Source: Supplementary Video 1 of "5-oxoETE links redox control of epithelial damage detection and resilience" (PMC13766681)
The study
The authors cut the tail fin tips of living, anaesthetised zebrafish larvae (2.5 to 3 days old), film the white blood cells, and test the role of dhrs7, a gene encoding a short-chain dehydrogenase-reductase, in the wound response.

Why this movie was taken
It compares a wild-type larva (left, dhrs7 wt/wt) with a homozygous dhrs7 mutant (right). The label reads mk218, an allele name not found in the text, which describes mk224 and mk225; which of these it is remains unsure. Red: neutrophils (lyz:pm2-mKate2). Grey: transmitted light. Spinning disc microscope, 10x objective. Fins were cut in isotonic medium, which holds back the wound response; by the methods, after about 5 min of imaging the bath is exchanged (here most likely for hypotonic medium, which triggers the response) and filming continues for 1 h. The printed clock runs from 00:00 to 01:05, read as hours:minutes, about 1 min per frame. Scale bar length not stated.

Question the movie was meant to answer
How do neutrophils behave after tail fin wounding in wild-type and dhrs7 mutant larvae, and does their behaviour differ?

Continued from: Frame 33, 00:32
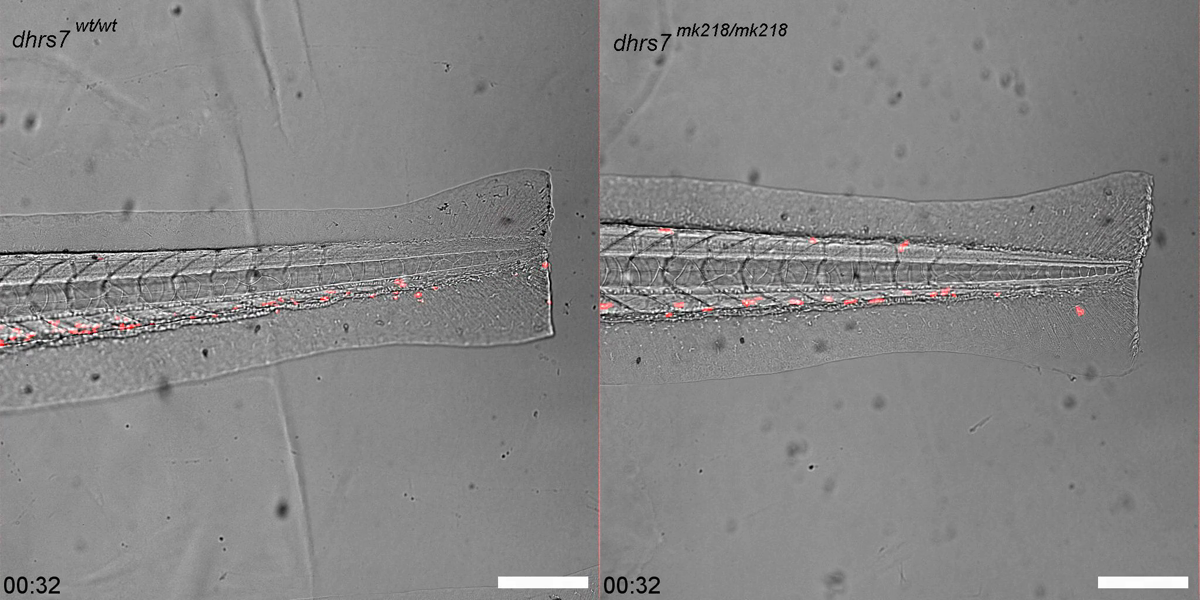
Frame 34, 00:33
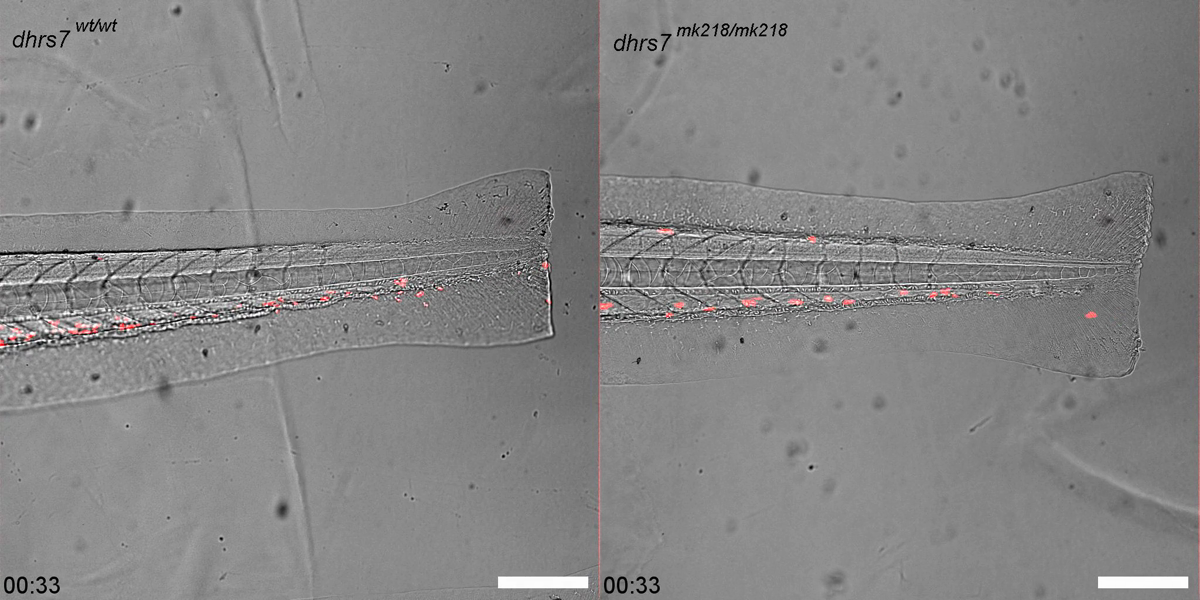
The mutant's leading neutrophil is now crawling fast, so loss of dhrs7 has not removed its ability to polarise and move. In one minute it advances about its own length, closing roughly a fifth of its remaining gap to the cut, and rounds from a bent, irregular profile into a compact oval. This step is about three times its average pace between 00:22 and 00:30 and at least as long as any one-minute step by the two wild-type cells now at the wound. The wound margin barely moves, so tissue is not carrying it. Its earlier slow progress was therefore not a fixed limit on motility; whether it was guided more weakly at first remains open.

The mutant's third dorsal cell and extra ventral cell have vanished, consistent with passage through a vessel or the focal plane and not with recruitment. The mutant row otherwise holds its place.

In wild type, the small mKate2 profiles beyond the niche cluster persist and shift slightly tailward, with another now separate in the ventral fin fold. This modestly strengthens the case for neutrophil release over protrusions alone, though the steps are short. The dim neutrophil on the trunk edge draws nearer the cut, and both earlier arrivals remain at the wound.

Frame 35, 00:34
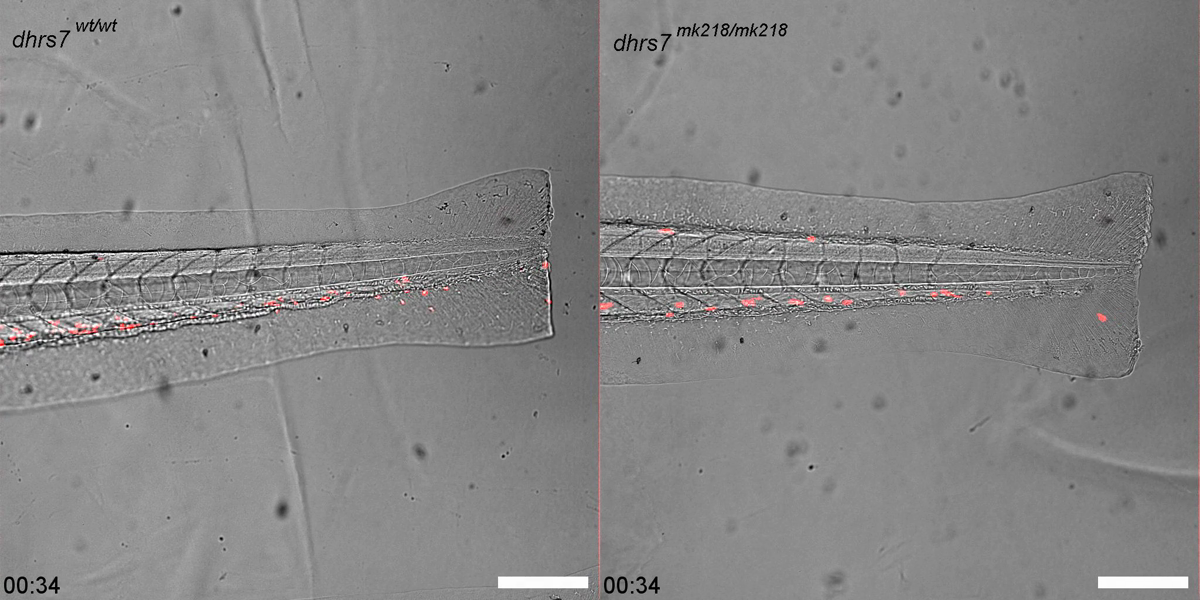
Neutrophil release from the wild-type niche now looks more convincing. The small mKate2 profiles beyond the hind cluster shift tailward again, one along the ventral edge of the trunk and another into the ventral fin fold, while the cluster itself stays put. Continued advance favours separate crawling cells over fixed protrusions, although their thin, broken shapes still make counting unreliable. The dim neutrophil ahead of them keeps nearing the cut, and the two earlier arrivals remain there, so the wound probably still offers a retention cue.

The mutant's leading neutrophil closes roughly another fifth of its remaining gap, while the margin stays still. Its body turns from lengthwise to oblique, in line with the fin's fanning fibres, but its path runs more directly at the cut than in the previous minute. The fibres may therefore shape the cell without setting its heading, which favours guidance from the wound. Behind it, the last cell in the ventral row draws in its tailward extension and rounds up, and its neighbours only rearrange. The mutant has a capable leader but no visible followers yet; one fish per genotype cannot attribute that to dhrs7.

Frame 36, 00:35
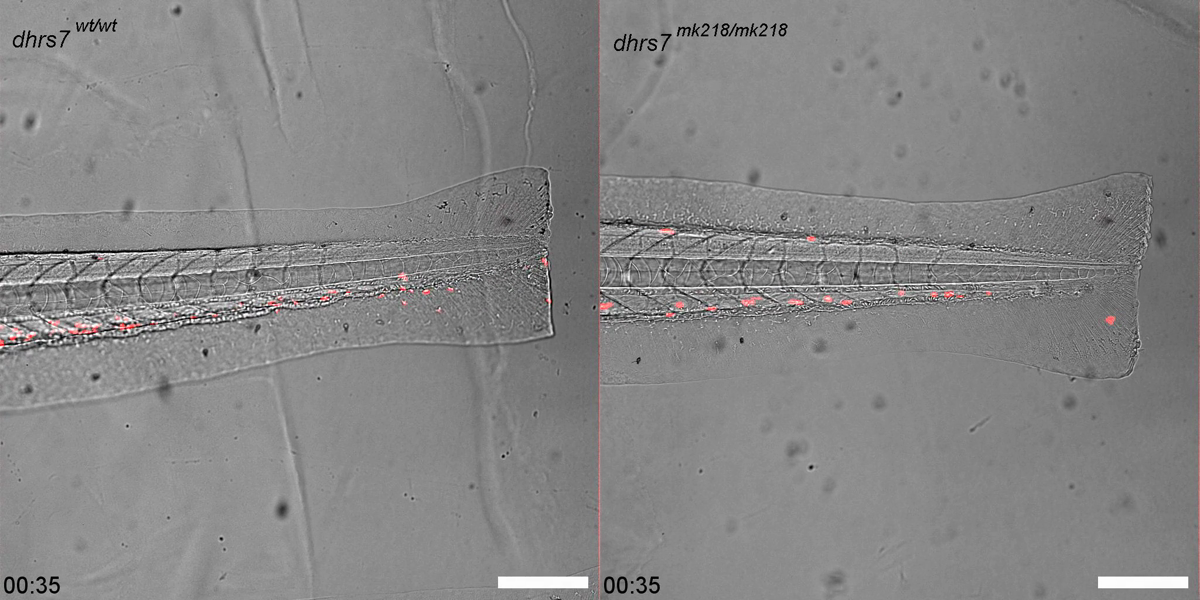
Wild-type neutrophils continue to leave the niche. Beyond the hind cluster, the foremost mKate2 profile along the ventral trunk and the one in the ventral fin fold both step tailward again, while the cluster and the nearby trunk tissue stay put. Several minutes of movement in the same direction now make fixed protrusions unlikely for these two, though the fainter fragments still cannot be counted. The dim neutrophil farther ahead is within about two cell lengths of the cut, where the two early arrivals stay, shifting only slightly along the edge.

The mutant's leading neutrophil closes about another quarter of its remaining gap and becomes compact, keeping the same slightly ventral heading as in the previous minute. A straight, persistent path toward the cut suggests that it is still being guided, though persistence alone could carry it this far. Near the hind end of the mutant row, adjoining cells draw in and separate without advancing, and the rest of the ventral row and both dorsal cells hold position. The emerging contrast is therefore in how many cells follow and not in whether a mutant cell can crawl, but differences in starting number and position and only one fish per genotype keep that provisional.

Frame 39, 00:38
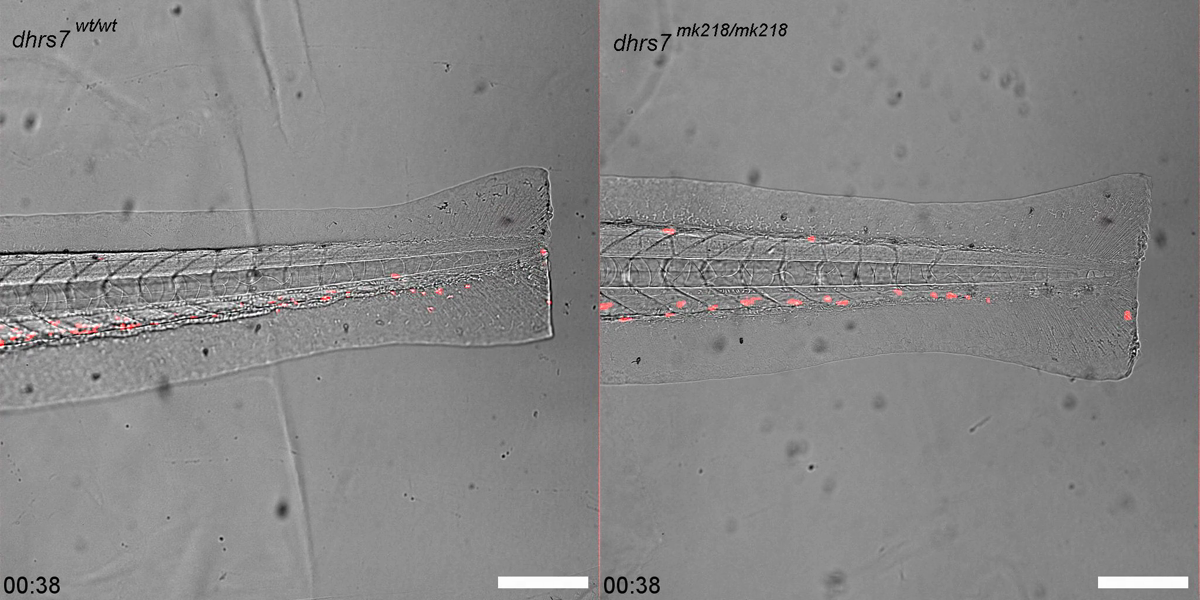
Wild-type recruitment is now a multicellular advance, while the mutant's lone leader comes within about one cell length of the wound margin. At least three wild-type neutrophils take successive steps beyond the niche: the foremost follows the ventral trunk toward the cut, one that had dipped into the fin fold turns back toward the trunk edge as it moves tailward, and another moves both tailward and ventrally into the fin. Their independent paths, while nearby tissue stays put, confirm crawling cells and rule out fixed protrusions. The dim neutrophil that travelled ahead of them reaches the edge just below the upper early arrival, so the wild-type wound probably holds three cells. That upper arrival slides along the margin toward the notochord, so it is retained without being immobilised.

The mutant leader lengthens toward the wound at 00:37, then becomes compact close to the edge, roughly 33 minutes after the probable exchange. Loss of dhrs7 therefore does not prevent a cell from homing to the wound, although this one started farther away. Its row sends no clear follower: a long mKate2 streak there at 00:37 is gone a minute later, perhaps a cell carried through a vessel. Fewer followers could reflect weaker attractant spread, weaker cell responsiveness or fewer neutrophils near the wound to begin with.

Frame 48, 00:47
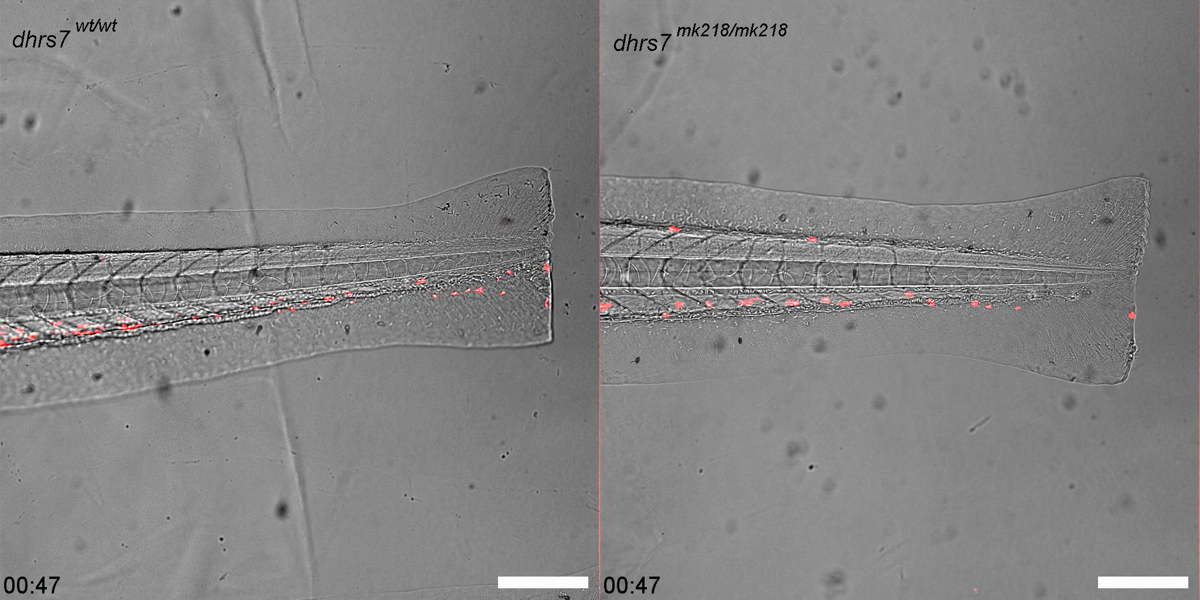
The wild-type fin now carries a stream of recruited neutrophils, and the mutant niche has begun to release followers too. In wild type, the cells beyond the niche keep advancing; the foremost, along the ventral trunk, is still about four cell lengths short of the cut. From about 00:43 the remaining cell at the niche's hind end also moves tailward, so recruitment is reaching farther back. At the wound, the upper early arrival first crawls a short way back along the notochord, then returns and slides ventrally past the dim third cell, while the lower one patrols its stretch of edge. They are retained but still motile.

In the mutant, the leader settles against the cut at about 00:39 and stays. From about then the last few cells of the ventral row spread out and step tailward; the hindmost progresses about two-thirds as far as the wild-type front and the next about a third, while most cells farther forward and both dorsal cells stay put. Loss of dhrs7 therefore does not abolish follow-up recruitment here; the contrast is now fewer and later followers. A weaker or shorter-ranged attractant could explain this, but so could reduced neutrophil responsiveness, a smaller pool of cells near the wound or differences between two individual fish.

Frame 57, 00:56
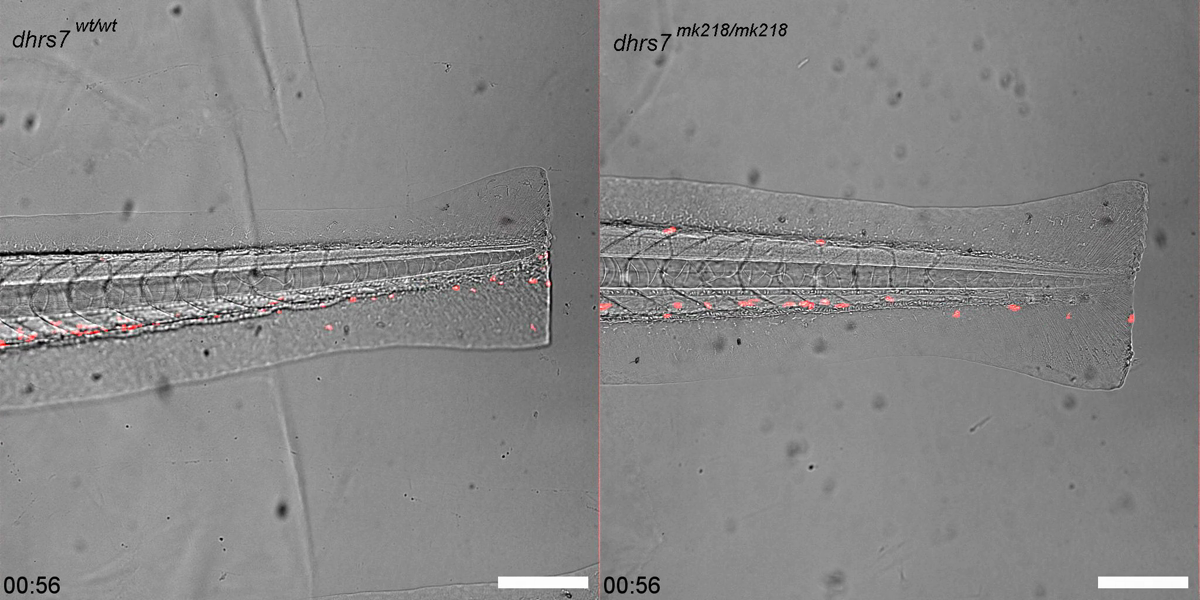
Wild-type recruitment is both reaching the wound in greater numbers and drawing from farther back. The two early arrivals slide along the edge toward each other and meet at about 00:50 to 00:51, then part again, so cells at the wound still patrol it. From about 00:52 the foremost trunk-following neutrophil closes up to the cut near the notochord tip, another nears the ventral margin through the fin fold, and a bright cell of the stream comes within about two cell lengths. At least four cells now lie at or beside the margin, although their crossing paths obscure exactly who arrived. Around 00:51 a further cell emerges from the niche well forward of the original hind cluster and crawls obliquely tailward through the fin fold. This fits an attractant reaching farther, or signals relayed by early arrivals; in zebrafish tail wounds, LTB4 signalling supports the later wave of neutrophils (PMC8298094).

The mutant followers are advancing too: the first closes nearly half its gap to the wound, two behind it converge, and a third enters the fin fold. The leader stays at the cut, still alone, and the rest of the row holds. The first follower moves about as fast as the wild-type stream. Loss of dhrs7 thus seems to limit the number and timing of responders more than crawling itself, in this one pair, though fewer mutant cells were near the wound at the start.

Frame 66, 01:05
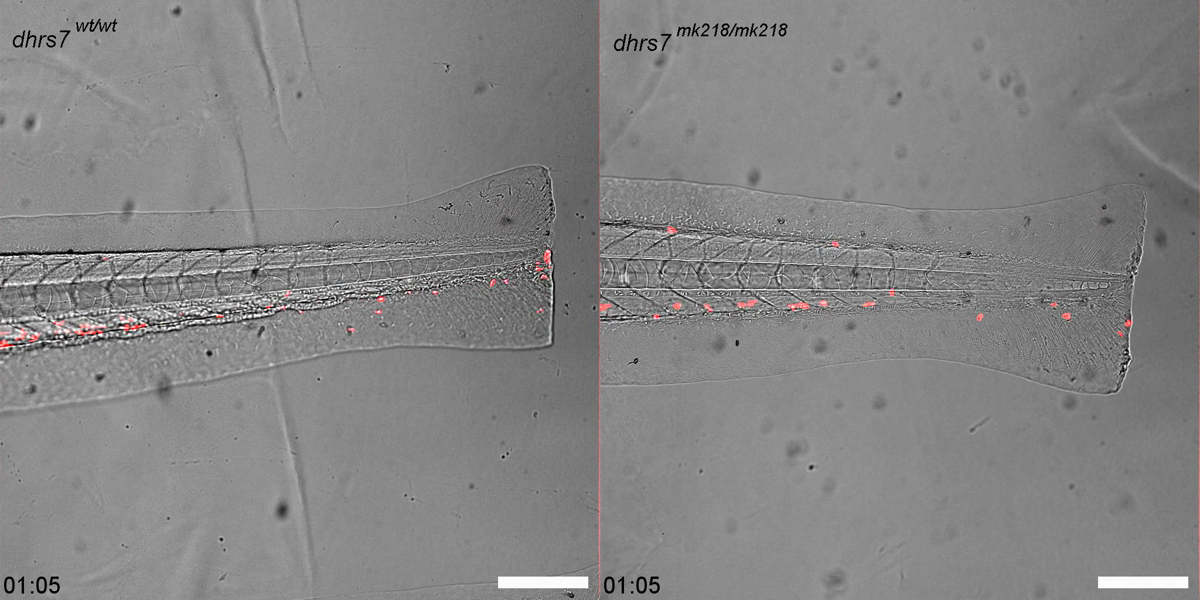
Neutrophils are now gathering at both wounds, and the wild-type response remains larger. In wild type, arrivals bunch at the margin near the notochord tip, with others just below and one farther ventrally, making roughly six cells at or beside the cut, though overlap prevents an exact count. The two early arrivals end up at or near this bunch. The stream behind keeps advancing along the ventral trunk and more slowly through the fin fold. Bunching fits retention, perhaps with neutrophils attracting one another, but no such signal is visible.

The mutant leader is about to be joined: its first follower crosses nearly all of the remaining gap and by 01:05 lies just ventral to it, within about one cell length of the margin. The next two cells separate and cross about half of their own gap, while a third advances slowly. The rearward end of the row releases another short tailward step, and one dorsal cell shifts tailward after about 01:00.

Mutant neutrophils can therefore leave the niche, steer and, for the leader, stay at the wound; what differs here is fewer, later arrivals. Reduced attractant supply or reach would fit, but the smaller number and greater distance of mutant cells at the start, weaker neutrophil sensitivity and fish-to-fish variation remain alternatives in a single pair.

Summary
Larval zebrafish neutrophils wait mainly in the ventral haematopoietic tissue. In earlier work, dilute water entering a cut swelled tissue and triggered lipid attractants through cPLA2; none of these molecules is visible here.

In isotonic medium (00:00-00:05), both larvae stayed quiet. Shortly after the probable bath exchange, both fins lengthened while their cut edges drew together (00:07-00:13), then slowly relaxed; epidermal swelling with migration or contraction at the wound would fit, although curling could contribute. In wild type, two neutrophils already outside the niche crawled to the cut and stayed there, the first about 00:20 and the second about 00:25-00:26. A third, dimmer cell set off along the trunk at about 00:20-00:22 and arrived about 00:38. From about 00:31 the niche released followers, and recruitment then drew on cells farther back. By 01:05 roughly six neutrophils lay at or beside the cut, with more approaching.

In the mutant, one neutrophil left the ventral row at about 00:16, crawled slowly at first and then fast, and reached the margin around 00:39. Others stepped out from about 00:39. By 01:05 the first lay within about one cell length of the cut, with two more about halfway there and another farther back.

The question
The movie answers this partly. Neutrophils in both larvae leave the niche and crawl to the cut, and those that arrive remain there, so these abilities do not strictly require dhrs7, assuming the allele abolishes its function. Nor is top crawling speed clearly lower: between 00:32 and 00:35 the mutant leader moved at least as fast as the early wild-type cells. The behaviour differs in number and timing: at 00:30 wild type has two cells at the wound and the mutant none, at 00:35 a wild-type stream contrasts with one mutant leader, and at 01:05 roughly six cells contrast with one and a second just short of it. Frames 00:00 and 00:07 show a similarly quiet baseline.

This fits reduced recruitment in the mutant. However, there is one fish per genotype, wild-type cells started nearer the cut, and at 00:00 the wild-type hind tail held roughly twice as many neutrophils. The movie also cannot separate weaker attractant from weaker neutrophil sensitivity.

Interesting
First, followers left each niche within roughly ten minutes of early cells reaching that wound (wild type from about 00:31, mutant from about 00:39, almost as its leader arrived). Early arrivals might relay the signal: in zebrafish tail wounds, knocking down LTB4 signalling reduced late recruitment (PMC8298094). A slowly spreading wound attractant would also fit, and the dim wild-type cell and the mutant leader set off with little or no such cue. Confidence is low. Laser-ablating the leaders, or removing the LTB4 receptor, would test it.

Second, neutrophils nearest the cut generally moved first and cells farther forward later, while dorsal cells barely responded. An early proximal and later distant wave is also reported in zebrafish tail wounds (PMC8298094). Recruitment may follow a spreading attractant front, or depend on local exits from the niche. Confidence is moderate for the order, low for the cause. Tracking many larvae by starting distance, and cutting at different distances from the niche, would help.

Third, the fins of both larvae changed shape transiently. They lengthened by about one neutrophil length, and their cut edges shortened by about a tenth in wild type and a twentieth in the mutant; both edges had regained their width by about 00:42 and the fins largely shortened again. In other zebrafish larvae, basal cells in hypotonic medium swelled and then shrank over about 15 minutes while wounded fin tissue contracted (PMC7721437). The smaller, briefer change in the mutant could reflect dhrs7, individual variation or tilt. Confidence is moderate for the shape change, low for a genotype difference. Three-dimensional imaging of labelled epidermal cells and myosin in replicate fish could resolve it.

